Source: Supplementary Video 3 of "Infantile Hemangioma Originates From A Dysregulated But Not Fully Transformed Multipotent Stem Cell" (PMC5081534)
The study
The authors isolate CD133-positive stem cells (HemSCs) from surgical specimens of human infantile hemangioma, a vascular tumour of infancy. They profile gene expression and surface markers, and grow the cells as tumorspheres to test their tumorigenic and differentiation potential.

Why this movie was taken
It is one of three videos from live imaging (about 21 h in the text; 13 tumorspheres in all) of HemSC-derived tumorsphere cultures. Spheres were grown in non-adherent plates, then moved to a Matrigel- or fibronectin-coated surface. One panel, greyscale transmitted light (looks like phase contrast); no fluorescent marker is evident in the frames seen, although the methods mention Hoechst nuclear stain before live imaging. No drug treatment is mentioned. The printed clock runs from 00:00 to 19:00, probably hours:minutes, so about 30 min per frame. No scale bar is seen. The caption does not say how this video differs from the other two, or which patient's cells are shown.

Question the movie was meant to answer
What do the tumorspheres and the cells around them do over time on an adherent surface, and do they interact?

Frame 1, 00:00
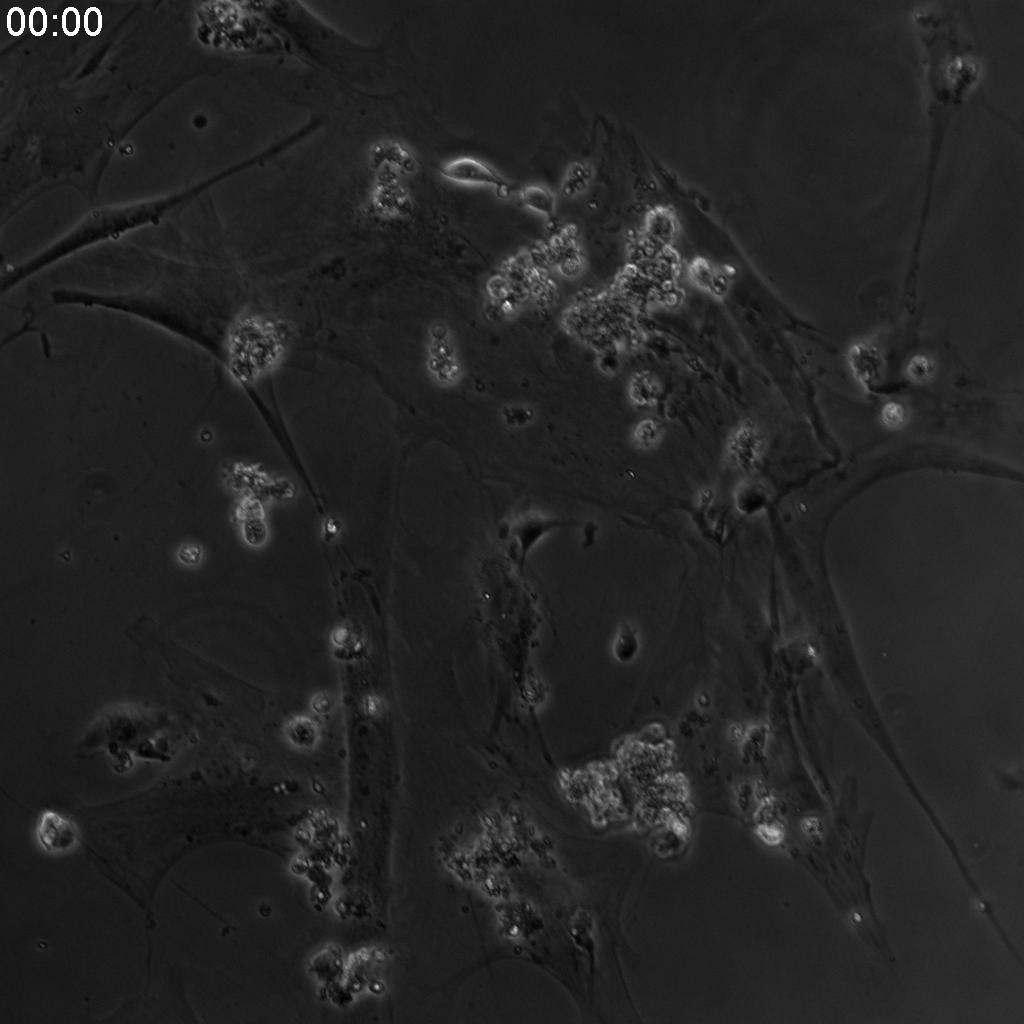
Infantile hemangioma is a vascular tumour thought, from other work, to arise from CD133-positive stem cells (HemSCs) that can become endothelial cells, pericytes or adipocytes. Without a surface to grip, survivors cling to one another as tumorspheres. Returned to Matrigel or fibronectin, they can engage matrix through integrins, assemble actin-based adhesions, flatten and crawl out. The experiment asks whether spheres stay cohesive, shed cells or fuse, and whether neighbouring cells take part.

Adhesion is already well advanced at the start of the recording. Very thin, broad cells with long tapering processes have spread across the matrix and overlap into a loose network, a mesenchymal shape that suggests strong attachment and traction. On or among them sit compact, granular aggregates of small rounded bodies, probably sphere remnants; their lumpy texture could also reflect dying, blebbing cells, and phase contrast alone cannot separate the two. Beside the largest upper aggregates, two refractile, spindle-shaped cells lie in line, joined by fine strands that reach toward an aggregate. They are thicker and less spread than the flat cells, so they are probably loosely attached and possibly motile. Whether they are leaving the aggregate, joining it or finishing a division cannot be told from one frame.

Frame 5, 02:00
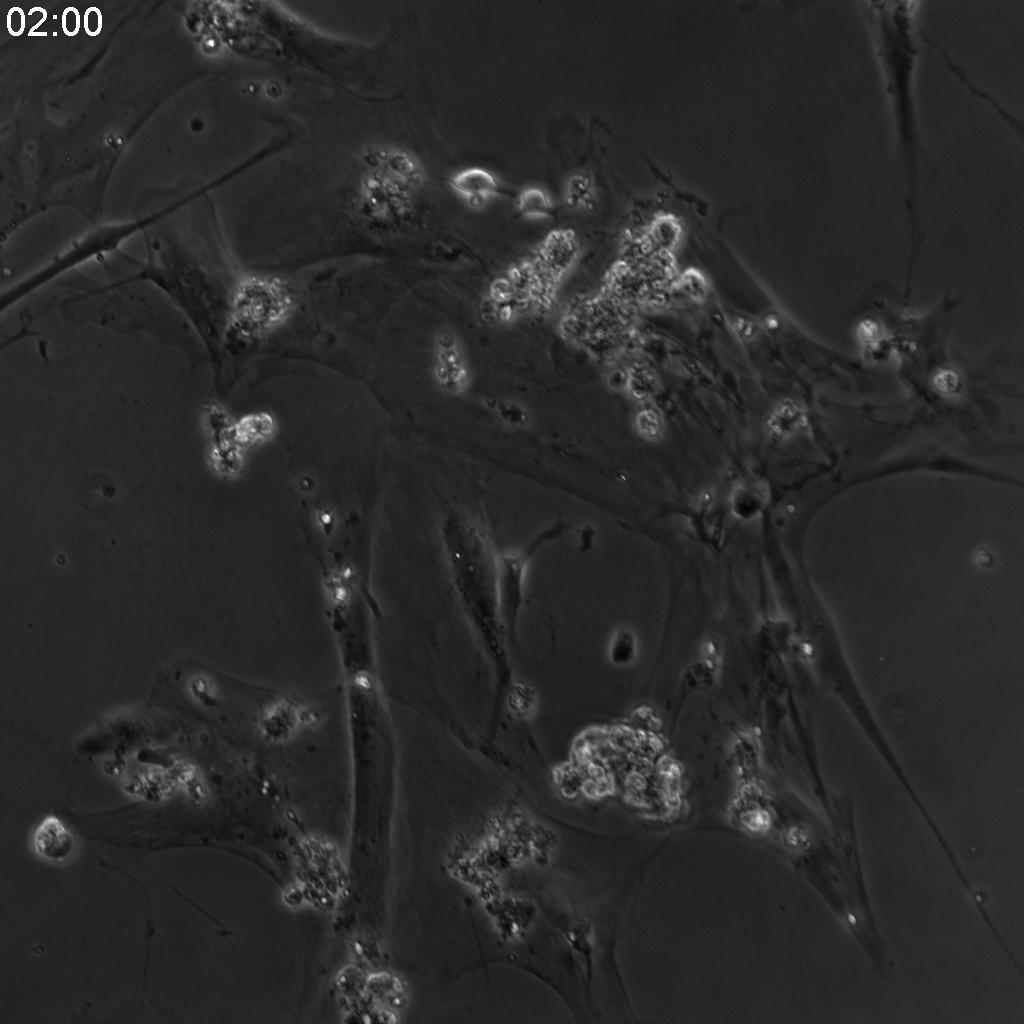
Some spread cells withdraw long processes while nearby aggregates shift, probably as traction on the matrix is released and rebuilt. The clearest case is the flat cell carrying a granular cluster at upper left: its long lower process shortens over the first hour and is gone by 01:30, as expected when adhesions release and actomyosin reels the process in. A small aggregate nearby stays put until 01:00, then by 01:30 has jumped toward that cell and turned. The timing suggests a tether, although no link is visible and active crawling cannot be excluded.

The large lower aggregate tucks in a lobe and becomes more compact, mostly in the first half hour, probably through cell-cell adhesion and cortical tension, although a turn of the whole mass could contribute. Near the centre, a small cell extends a new process beside a broad cell that narrows into a spindle.

The refractile pair shortens and rounds, still joined by a strand. By 01:30 the strand that had reached the smaller upper aggregate runs to a small cluster instead, so that contact was easily exchanged. This weakens the idea that the pair is emerging from the aggregate, but does not establish division.

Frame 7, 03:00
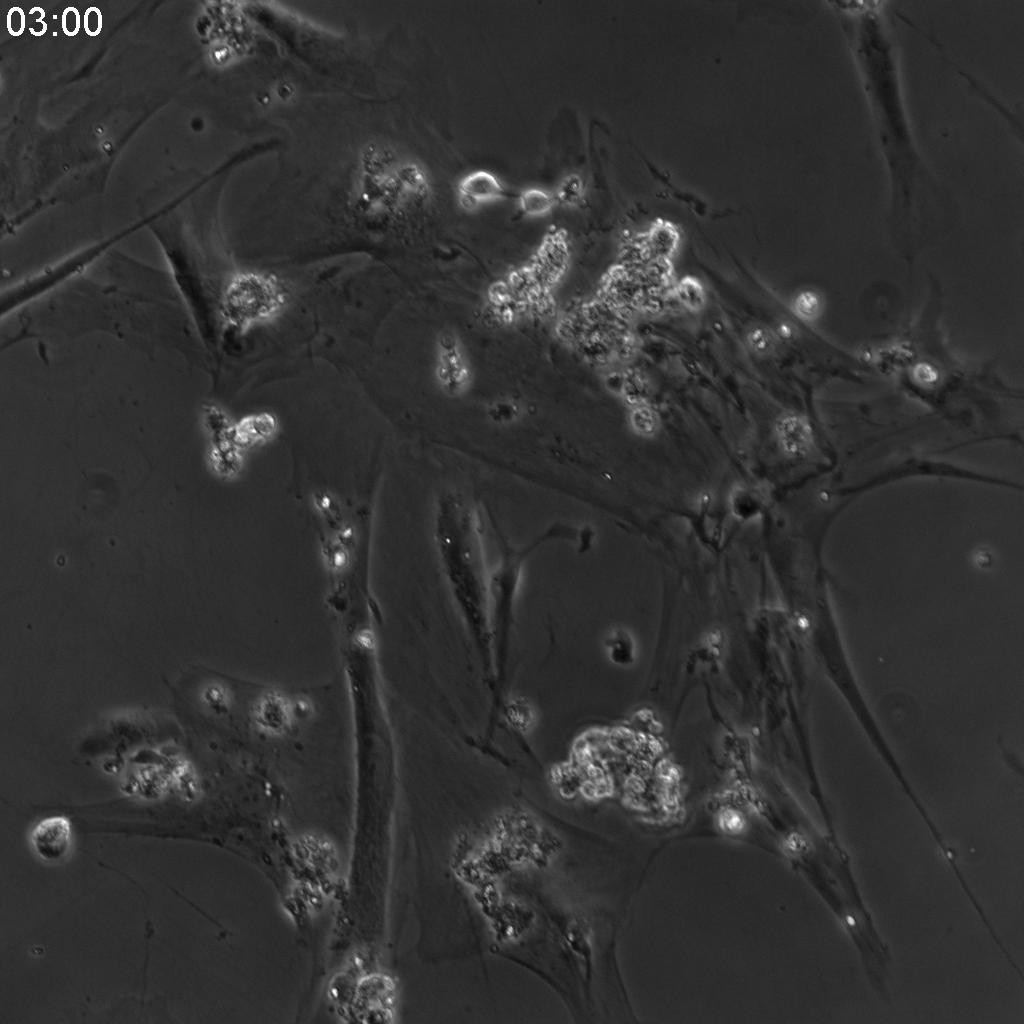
The anchored cells keep contracting and crawling, while the large aggregates hold together, so most movement this hour is at their margins. The flat cell beside the upper-left cluster draws in its side process and narrows into a dense spindle, and its cluster rounds up. At upper right, a spindle whose granular aggregate had slipped out of view after 01:00 reverses: its thick body advances along its own leading process toward the network and brings the aggregate back into view, as when actomyosin pulls the nucleus and body up behind a gripping front.

Two rounded cells at the right-hand junction change place over tens of minutes. By 03:00 one appears to have shifted along a spread cell's edge toward the largest upper aggregate, although half-hour gaps leave its identity uncertain. Weak adhesion would allow crawling, towing or drift.

A small cluster also moves closer to the large lower aggregate, mainly after 02:30, without touching it. The refractile pair rounds further but stays joined, so division remains unproven.

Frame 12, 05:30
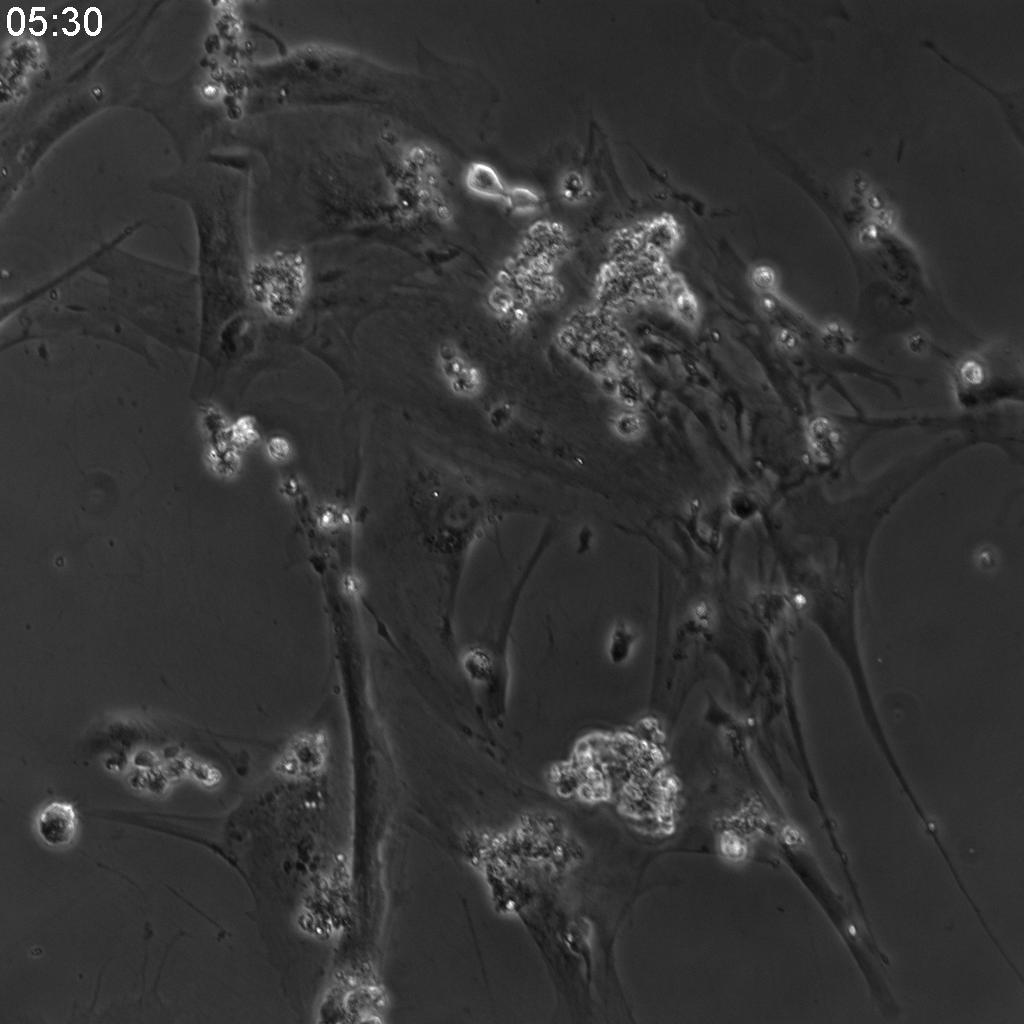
Contractile, adherent cells are now carrying small clusters into new contacts, while the three largest aggregates stay cohesive and neither disperse nor fuse. At lower left, a spread cell withdraws its thin margin as the small bodies on it gather into one cluster by about 04:00. This favours towing by retracting membrane over independent crawling. The upper-right cell advances in a burst between 03:30 and 04:00, bringing its aggregate with it, as expected if rear adhesions suddenly release.

Near the centre, the broad cell withdraws the process that pointed toward the large lower aggregate, and the small cluster at its end moves up with it. Meanwhile the body of the small central cell slides down its own long process, so by 05:00 to 05:30 cell and cluster lie against each other. Their meeting needs only traction, although attraction cannot be excluded. At left, a rounded body separates from a small aggregate by 05:00, next to the tip of a long spindle; pulling is plausible, but shedding is possible.

The upper-left flat cell re-spreads, so its earlier narrowing was reversible. The refractile pair closes its gap, probably by shortening its strand; their relationship remains unresolved.

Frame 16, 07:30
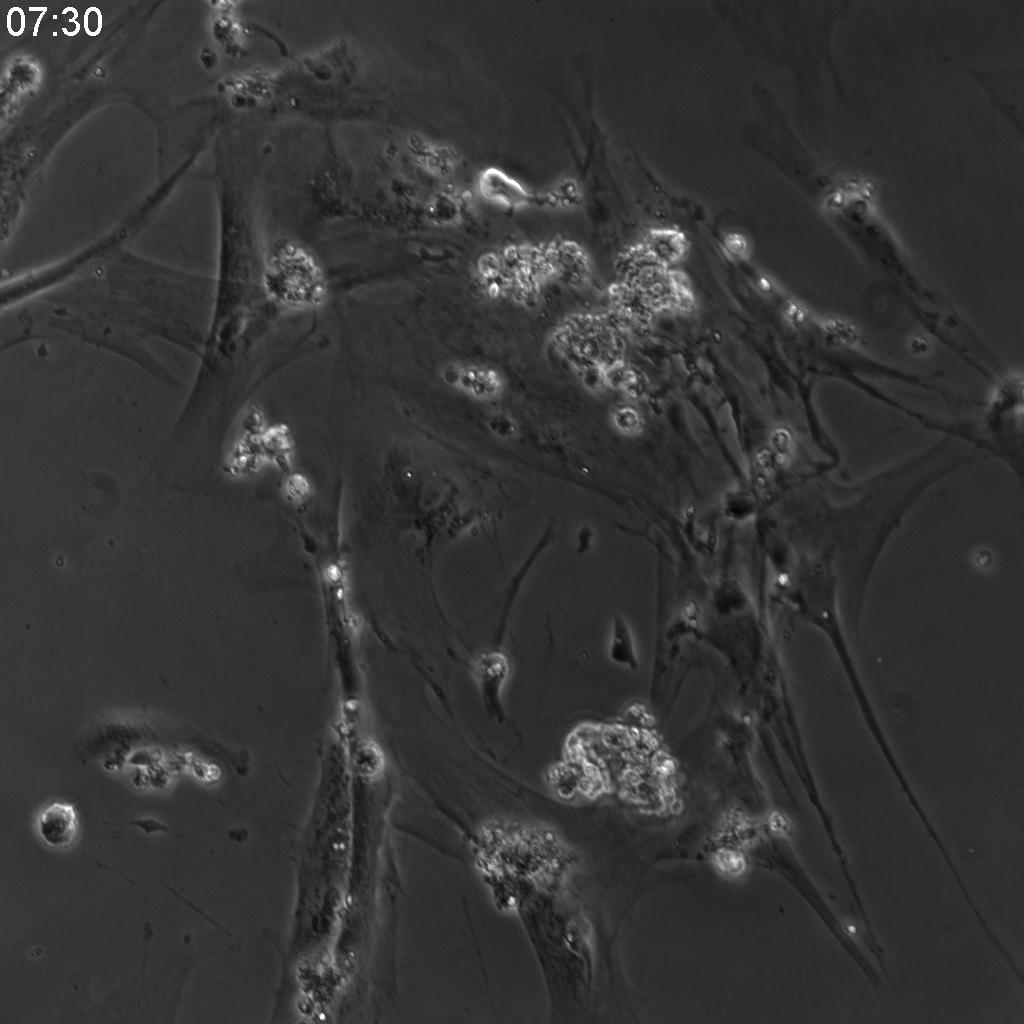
Spread cells keep crawling and releasing their rears, and passive cargo follows. At lower left, the flat cell draws in its long side process between 06:30 and 07:00 and narrows alongside the neighbouring spindle, and the cluster gathered on its margin is carried onto that spindle by 06:30. Small remnants stay on its former path, as when membrane tears from strong adhesions. The rounded cell near the process tip does not move, so it was probably not firmly tethered there. Near the centre, the small cell now carries the cluster it met on top of its body from 06:00.

Some separations reverse. The left aggregate closes on its detached rounded body by 07:00, as the upper-left flat cell extends a broad lower process beside it; this favours transport by the spread cell over shedding. At right, a small body slides along a long, straight process toward its cell body from 06:00, possibly carried by rearward membrane or actin flow.

The smaller upper aggregate turns as a unit, mainly after 07:00, bringing one end nearer its larger neighbour, without fusing. Nearby, the refractile pair becomes one elongated body with a beaded strand reaching a small cluster. It may have been two lobes of one cell, although overlap or merging is possible; completed division looks less likely.

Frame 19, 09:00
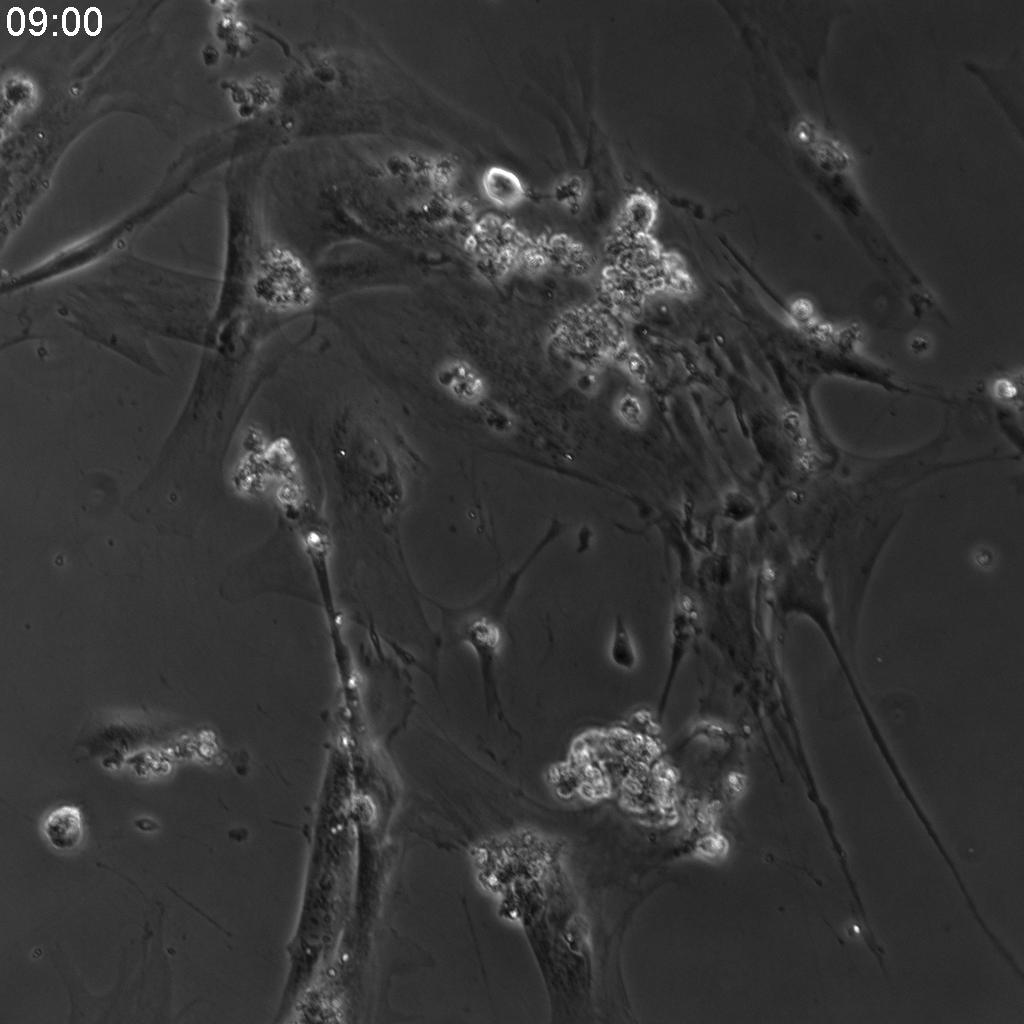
Rear retraction is now delivering cargo to new places and breaking one bridge in the network. At lower right, a spread cell loses its long lower process, mostly by 08:00, and its granular cluster ends up against the large lower aggregate. Contact followed traction from neighbouring cells, with no sign of chemotaxis, and whether the two adhere is unclear.

At right, a spindle draws in its tail toward the junction. The bodies strung along it slide and bunch against a nearly stationary cluster, leaving a thin straight fibre that is probably residual membrane or process.

The upper-right cell reverses: its process lets go of the junction by 09:00 and shortens, and its body and cluster shift back, as when a stretched cell loses front adhesion.

The refractile cell rounds up, keeping its strand, which supports one cell rather than two; this could be detachment, pre-mitotic rounding or early death. The larger upper aggregate pushes out a rounded lobe, and neither upper aggregate fuses.

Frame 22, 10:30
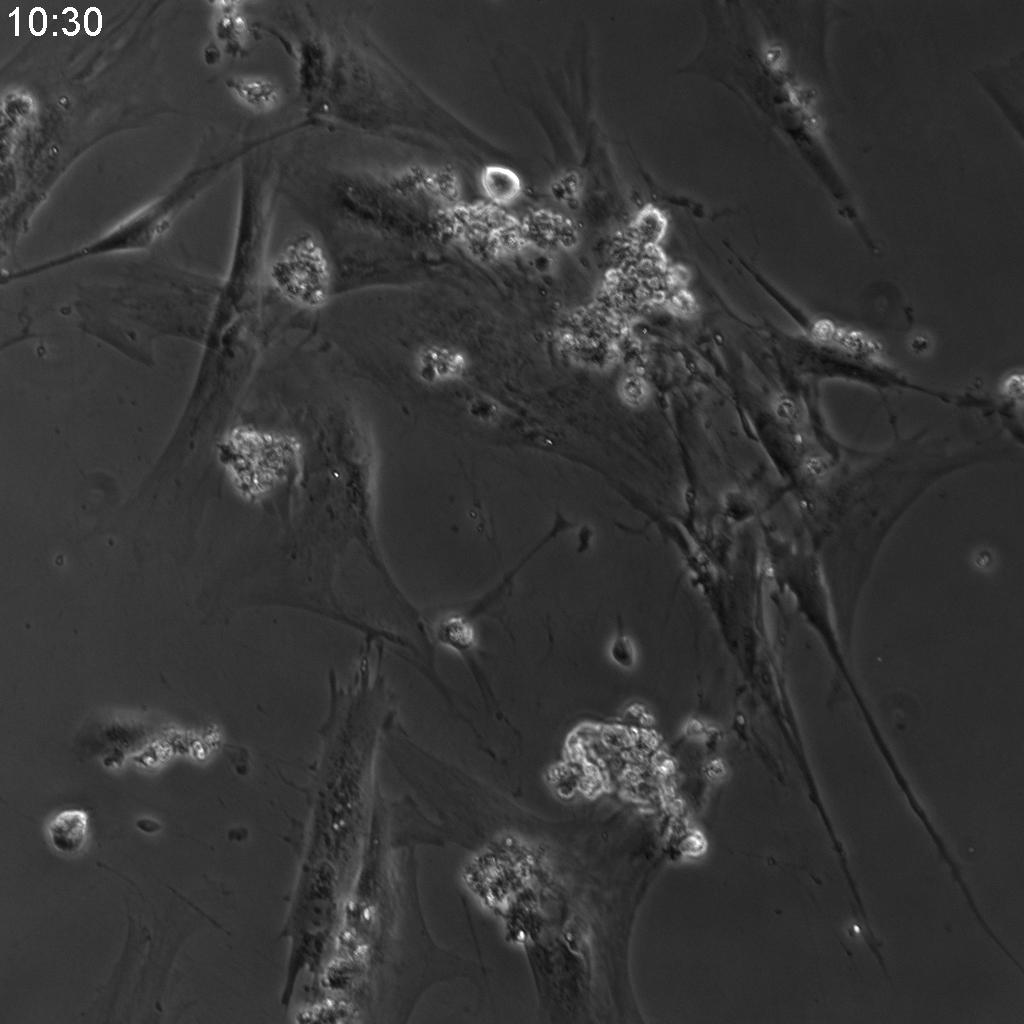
Tension has broken another bridge. The long beaded process joining the lower-left spindle to the left aggregate is intact at 09:30 and gone by 10:00. The aggregate keeps a short stub, then compacts into one mass, while the bodies once strung along the process bunch on the spindle and slide farther down it. Shortening toward both ends suggests rupture or release of a stretched process followed by actomyosin recoil. The flat cell alongside now reaches into the vacated strip with a frayed upper end, which could be spreading into freed space or retraction fibres.

The smaller upper aggregate slides away from its larger neighbour and by 10:00 lies against the granular bodies on its other side and the round refractile cell, so its outline joins theirs. The cell beneath probably carried it; whether it adheres is unclear.

Elsewhere, the central flat cell draws its margin into a smooth concave edge beside the small central cell, which shifts that way, probably pulled. A process reaching the top of the large lower aggregate also withdraws, yet the aggregate stays in place, so this link was not its main anchor. The cluster delivered earlier remains against it, consistent with adhesion. The upper-right cell keeps backing away with its cargo. The refractile cell stays round without dividing, making mitosis less likely but not excluded.

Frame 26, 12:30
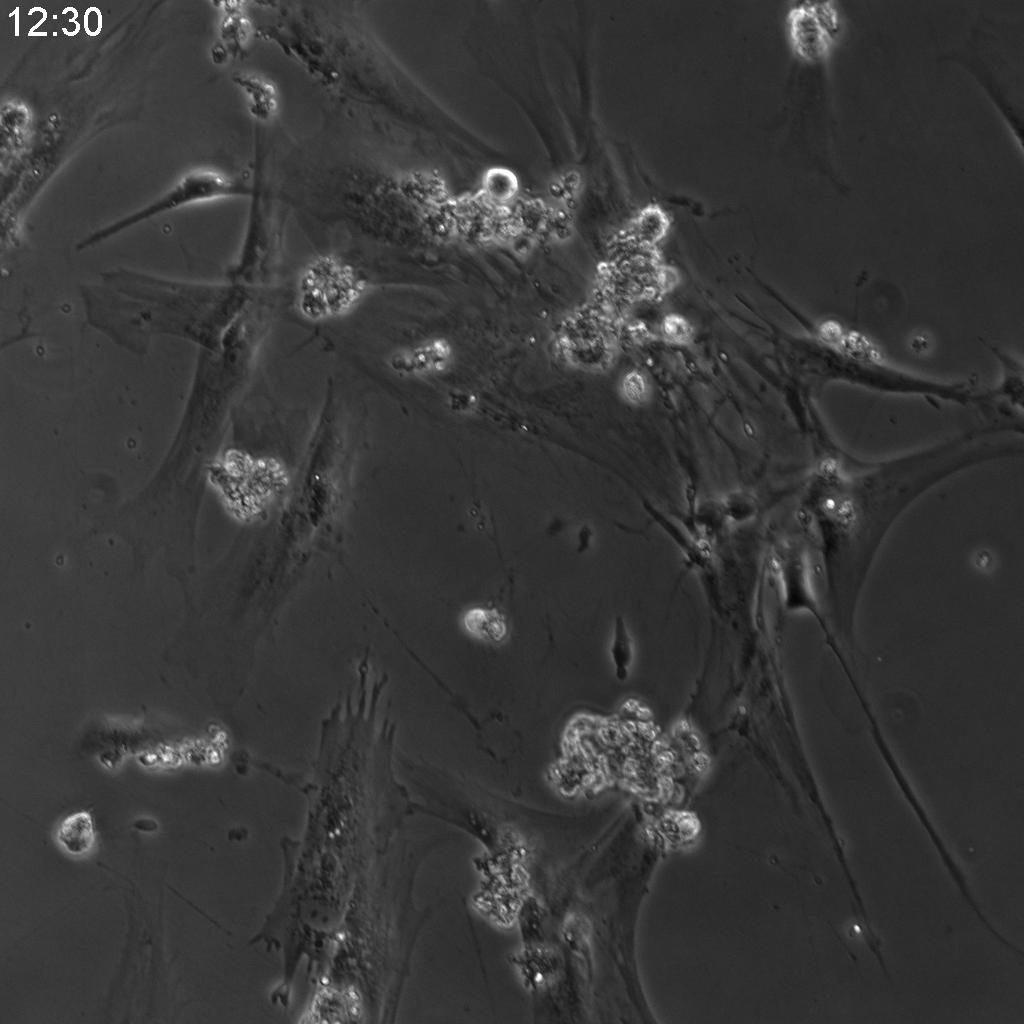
Release of adhesions now makes several cells collapse toward a rounded shape. The small central cell keeps its long upper process until 11:30, thinned to a jagged strand, while the flat cell to its left withdraws from it. By 12:00 its processes have shrunk to kinked stubs, and by 12:30 a smooth refractile sphere sits beside the granular cluster it has carried since about 06:00. The two bodies are therefore most likely cell and cargo rather than two daughters. Lost anchorage probably let actomyosin pull the cell in, but early death remains possible. The flat cell has narrowed into a spindle, leaving a thin beaded strand on its former path.

The upper-right cell retracts fastest between 11:00 and 12:00, ending as a compact body with its cargo. A thin sheet then broadens beside it by 12:30, so re-spreading may already have begun. The upper-left spindle also loses its far attachment and thickens beside a spread cell.

At the large lower aggregate, two small clusters left by the retracted spread cell close the gap on its right side and join its outline by 12:30. This looks like small-scale coalescence, although overlap is possible. At lower left, the flat cell's thin side process reaches the end of the elongated granular aggregate, a new contact. The two upper aggregates remain distinct.

